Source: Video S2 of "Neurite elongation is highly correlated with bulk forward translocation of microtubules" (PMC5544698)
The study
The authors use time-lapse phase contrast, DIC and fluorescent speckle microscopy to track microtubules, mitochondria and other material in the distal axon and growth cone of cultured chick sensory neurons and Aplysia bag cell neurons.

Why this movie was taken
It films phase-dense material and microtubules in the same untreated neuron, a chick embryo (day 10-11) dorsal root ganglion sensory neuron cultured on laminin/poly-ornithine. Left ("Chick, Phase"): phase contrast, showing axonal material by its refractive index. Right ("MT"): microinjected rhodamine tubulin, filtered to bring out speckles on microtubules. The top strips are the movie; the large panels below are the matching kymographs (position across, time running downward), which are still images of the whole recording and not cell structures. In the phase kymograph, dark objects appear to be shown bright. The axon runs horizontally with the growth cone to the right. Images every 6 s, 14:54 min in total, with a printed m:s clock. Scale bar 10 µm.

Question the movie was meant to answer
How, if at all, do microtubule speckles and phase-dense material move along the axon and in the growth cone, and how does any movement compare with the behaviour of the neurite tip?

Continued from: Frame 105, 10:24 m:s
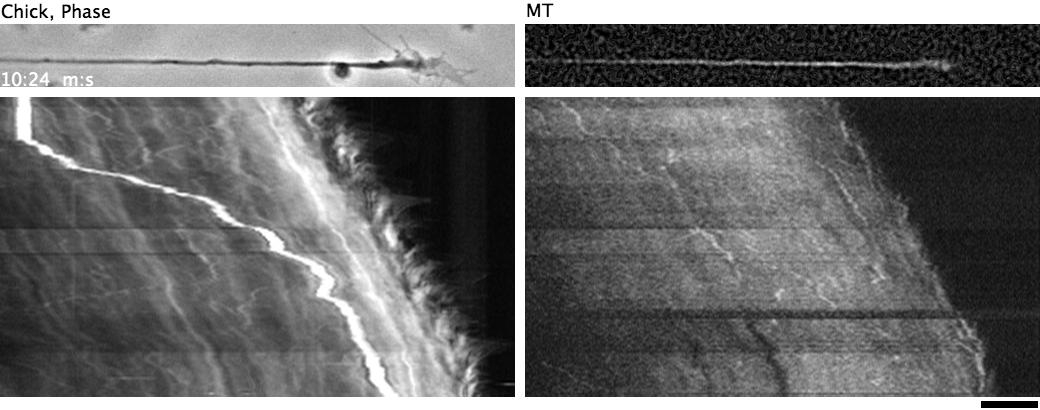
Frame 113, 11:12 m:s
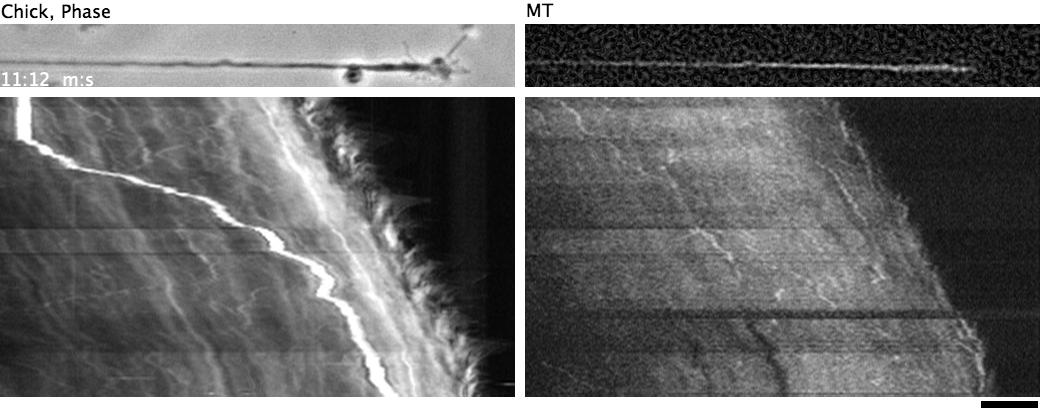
The growth cone core surges toward its leading margin, and the neck is drawn out as new axon. The dense centre and tubulin front each gain roughly 3–3.5 µm in 48 s, while the veil and fine filopodia ahead fold into a compact knot with one straight filopodium to the side. The foremost margin does not advance, so microtubules and cytoplasm are filling space the actin margin had already explored. The dense particle in the distal axon gains only about 1.4 µm, so the front briefly outruns the shaft, and tip assembly or stretching of the distal bundle probably adds to bulk advance.

The bump on the mid-shaft advances about 1.5–2 µm, near 2 µm/min, and by 11:12 lines up with a forward-slanting dark streak in the tubulin kymograph. The bundle bends there, so shaft framework and cytoplasm are probably moving together far behind the tip.

Tubulin signal drops along the whole axon from about 10:42 to 11:00, then largely recovers by 11:06; such uniform loss suggests focus or illumination, not microtubule disassembly.

The round body gains only about 2 µm and stays beside the shaft, briefly matching the bulk speed.

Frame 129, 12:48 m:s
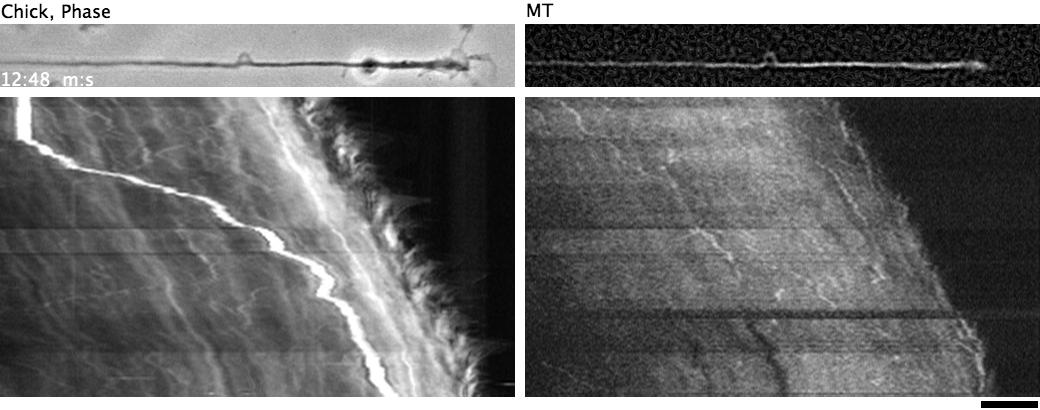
The shaft's microtubule bundle buckles into a small loop that travels forward with the axon. The mid-shaft bump rises by 12:48 to an arch about 2 µm high, and the tubulin signal follows the same curve, so microtubules are inside it. This supports reading the dark kymograph streak as the bundle leaving the axon's line, not microtubule loss. The arch's base moves about 3–3.5 µm in 96 s, near 2 µm/min, mostly before about 12:20, then slows. Buckling suggests local compression, with material behind moving faster than material ahead, though local weakness or lost adhesion is possible.

The compact growth cone knot splits into a two-pronged fork by 12:00. A side filopodium reaches a piece of debris fixed to the substrate by about 11:54 and stays in contact with it, while another curves far ahead without clear tubulin. A thin veil spans the prongs by 12:48. The tubulin front gains only about 2 µm, mostly early, so the loop closes on it. The contact might restrain or steer the cone, but the timing alone does not show that.

The round body nearly stalls until 12:00, then gains about 2 µm, ending over the shaft.

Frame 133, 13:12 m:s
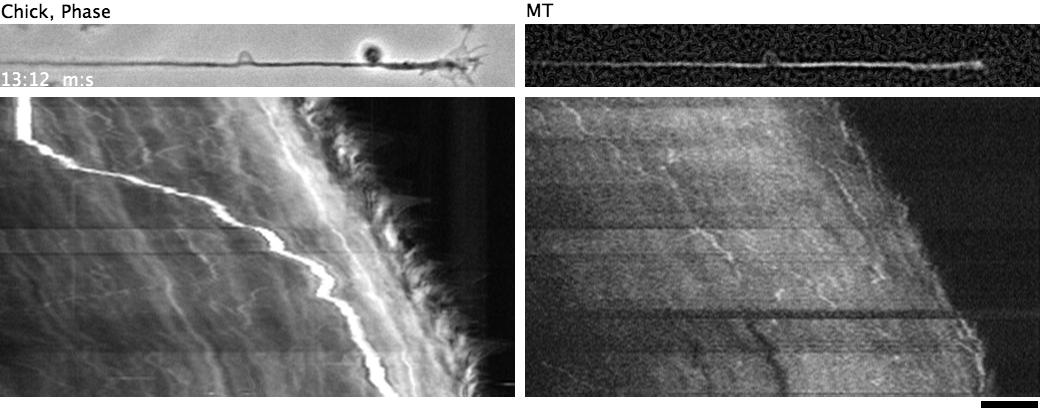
Forward advance pauses while the growth cone spreads its actin-rich margin. The tubulin front gains nothing measurable in 24 s, and the base of the mid-shaft loop stays put, matching the near-vertical tracks of both in the tubulin kymograph at this time. Core and shaft have slowed together, so the microtubule framework still appears mechanically linked to the tip. The loop persists without relaxing, and tubulin still follows its curve, so any compression there has not been relieved.

Meanwhile the long curved filopodium withdraws by 12:54, one extends to the side by 13:00, and by 13:12 the fork has become a fan of several filopodia without clear tubulin. Actin-based probing therefore continues without the core.

Between 12:54 and 13:00 the round body flips nearly 2 µm off the shaft while gaining only about 0.5 µm forward, then stalls. The shaft is not carried with it, though a shallow bow appears just distal to it by 13:06–13:12. This again suggests a flexible external attachment; the bow may be a weak tug or slackening behind the stalled tip.

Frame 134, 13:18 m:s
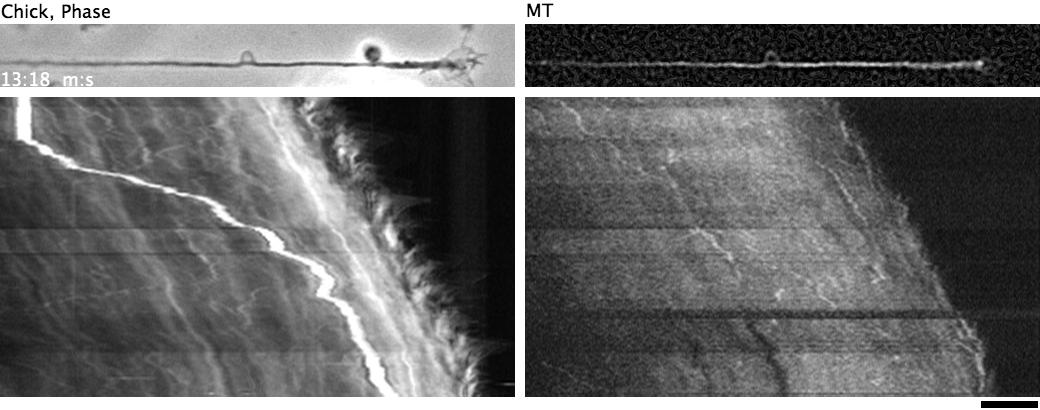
The shallow bow in the distal axon largely straightens within 6 s, while the axon gains no measurable length. The phase-dark shaft and its tubulin bundle flatten together, as they did in earlier swings, so the microtubules again follow the neurite's shape. The round body stays put while the bow relaxes, which makes slackening followed by renewed tension somewhat likelier than a steady tug from the body. One small shift cannot settle this.

The mid-shaft loop persists with tubulin along its curve. It shifts forward by perhaps 0.3 µm, while the tubulin front gains nothing. This hints that the shaft is edging forward behind a paused tip, but the shift is near the detection limit.

At the growth cone, the fan of filopodia stays open and a faint veil now seems to fill some of the gaps between them, without clear tubulin. Actin-based spreading probably continues while the microtubule core waits.

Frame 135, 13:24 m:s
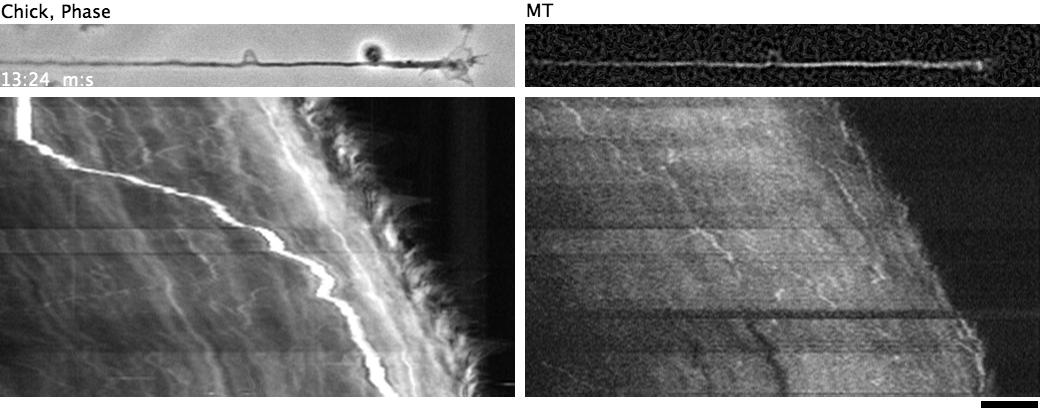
The shaft appears to edge forward again while the tip stays paused, extending the slight shift in the last note. The mid-shaft loop moves perhaps 0.4 µm in 6 s, in phase and tubulin alike, and a dense particle on the distal axon, probably the organelle followed earlier, gains about 0.3 µm. Each step is near the detection limit, but agreement between two distant markers makes slow bulk advance of shaft and cytoplasm somewhat more likely than chance jitter. The tubulin front gains nothing measurable, so material is probably still crowding in behind the growth cone, which would also fit the loop remaining buckled.

The round body stays in place beside the now nearly straight axon, so it does not share this small advance.

The growth cone rearranges the filopodia and veil of its fan without clear tubulin. A focus change darkens and thickens the shaft, so fine changes in the veil, or dimming of tubulin in the loop, cannot be read as biology.

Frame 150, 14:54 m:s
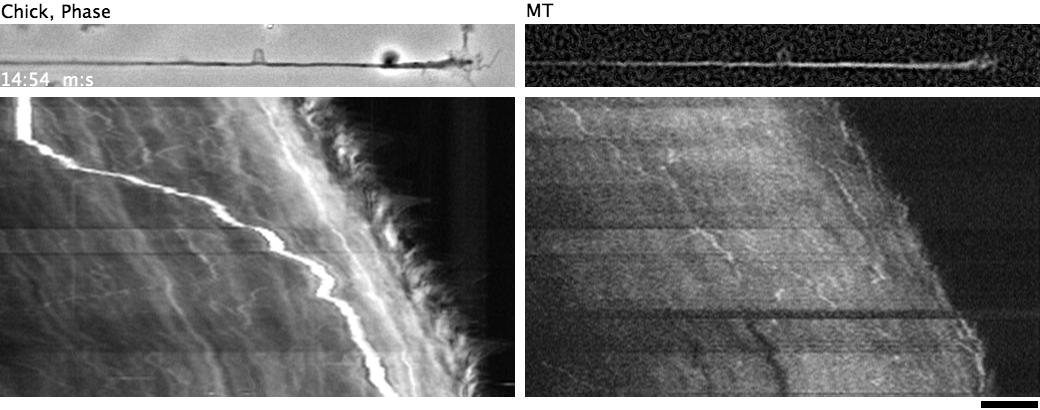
The distal axon resumes thickening into new shaft, while its framework advances more slowly than in mid-recording. The fan narrows and the dense neck extends roughly 2 µm, with a compact knot ahead of it. Faint, splayed tubulin enters this region, but the bright front hardly advances, so a few microtubules are probably exploring ahead of the bundle. The dense particle behind gains only about 1.1 µm in 90 s, near 0.7 µm/min, so shaft and tip have slowed together.

The side filopodium keeps hold of the fixed debris throughout and becomes a straight, dense strand by 14:24. It may be under tension, but whether it restrains the cone is unknown. In the phase kymograph, material in the margin streaks rearward while the shaft's tracks still slant forward, as expected if actin flows back ahead of an advancing core. Forward filopodia extend, withdraw and re-form by 14:36 without clear tubulin.

The mid-shaft loop gains about 1.5 µm, mostly by 13:54, and becomes taller and narrower with tubulin still along its curve. A second, lower bump emerges more proximally, in line with another dark tubulin kymograph streak. Persistent buckling fits material moving forward behind a slowed tip. The round body nearly stalls until 14:12, then gains about 2 µm as it settles onto the shaft.

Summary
A chick sensory axon lengthens on laminin while its microtubule core and phase-dense contents move forward together. From 00:00 to 14:54 the tubulin front advances about 27 µm and dense material in the distal axon about as far, both near 1.8 µm/min. The actin-rich margin behaves differently: filopodia extend, fold and withdraw, usually without clear tubulin, and material there often moves rearward. The core follows in episodes, around 05:36, 08:54 and 11:12, as the neck is drawn out into new shaft. Some side filopodia stay fixed while the axon's interior slides past. Sideways swings at 02:12 and 04:18 carry tubulin with the shaft, so the bundle is mechanically part of the neurite. From about 09:00 a mid-shaft bump travels forward and grows into a microtubule-containing loop. One dense particle runs toward the cell body (09:30–10:18) at about 22 µm/min, probably motor cargo. A round body, probably attached outside the axon, covers about 64 µm in irregular runs and does not report bulk flow.

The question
Clearly for the shaft, partly for the growth cone. In the kymographs, tracks in both channels slant toward the tip along most of the visible axon, mostly 1.4–2 µm/min, close to the tip's average rate. In the frames, a tubulin spot beside a phase-dense one (about 06:36–08:36, near 3 µm/min), the distal particle and the bump or loop (08:54–14:54, about 1.7 µm/min) show the same direction. This favours bulk advance of the framework, including microtubules, over tip assembly alone. In the growth cone's margin, phase-dense material streaks the opposite way, rearward, consistent with retrograde actin flow. The same pattern is described in other work (PMC6275320). Tubulin ahead of the front is too faint here to show whether microtubules also move rearward. The match is an average: the front sometimes outruns the shaft, as around 05:36 and 11:12, so local assembly or stretching remains possible. Force generation was not tested, and this is one neuron.

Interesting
1. The microtubule bundle buckles into a travelling loop (bump from about 09:00, clear loop by 12:48), with a second bump appearing behind it. This could mean compression, with proximal material arriving faster than distal material leaves. I am confident the loop contains microtubules, less so about compression. Tracking markers on both sides would measure local strain; reducing contractility with blebbistatin could test its role.

2. The round body stands still at first, then runs near 20–30 µm/min at times, swinging around the shaft. It may be debris or a vesicle coupled intermittently to the membrane or to motors. Its speed is clear; its identity and attachment are guesses. Membrane labelling and coated beads, with motor inhibitors, would test this.

3. A filopodium reaches fixed debris by about 11:54 and keeps contact to the end, while tip and shaft slow. The contact is clear; that it restrains the cone is a guess, since one coincidence cannot show cause. Cutting such a filopodium with a laser, or imaging traction force around it, would test it.

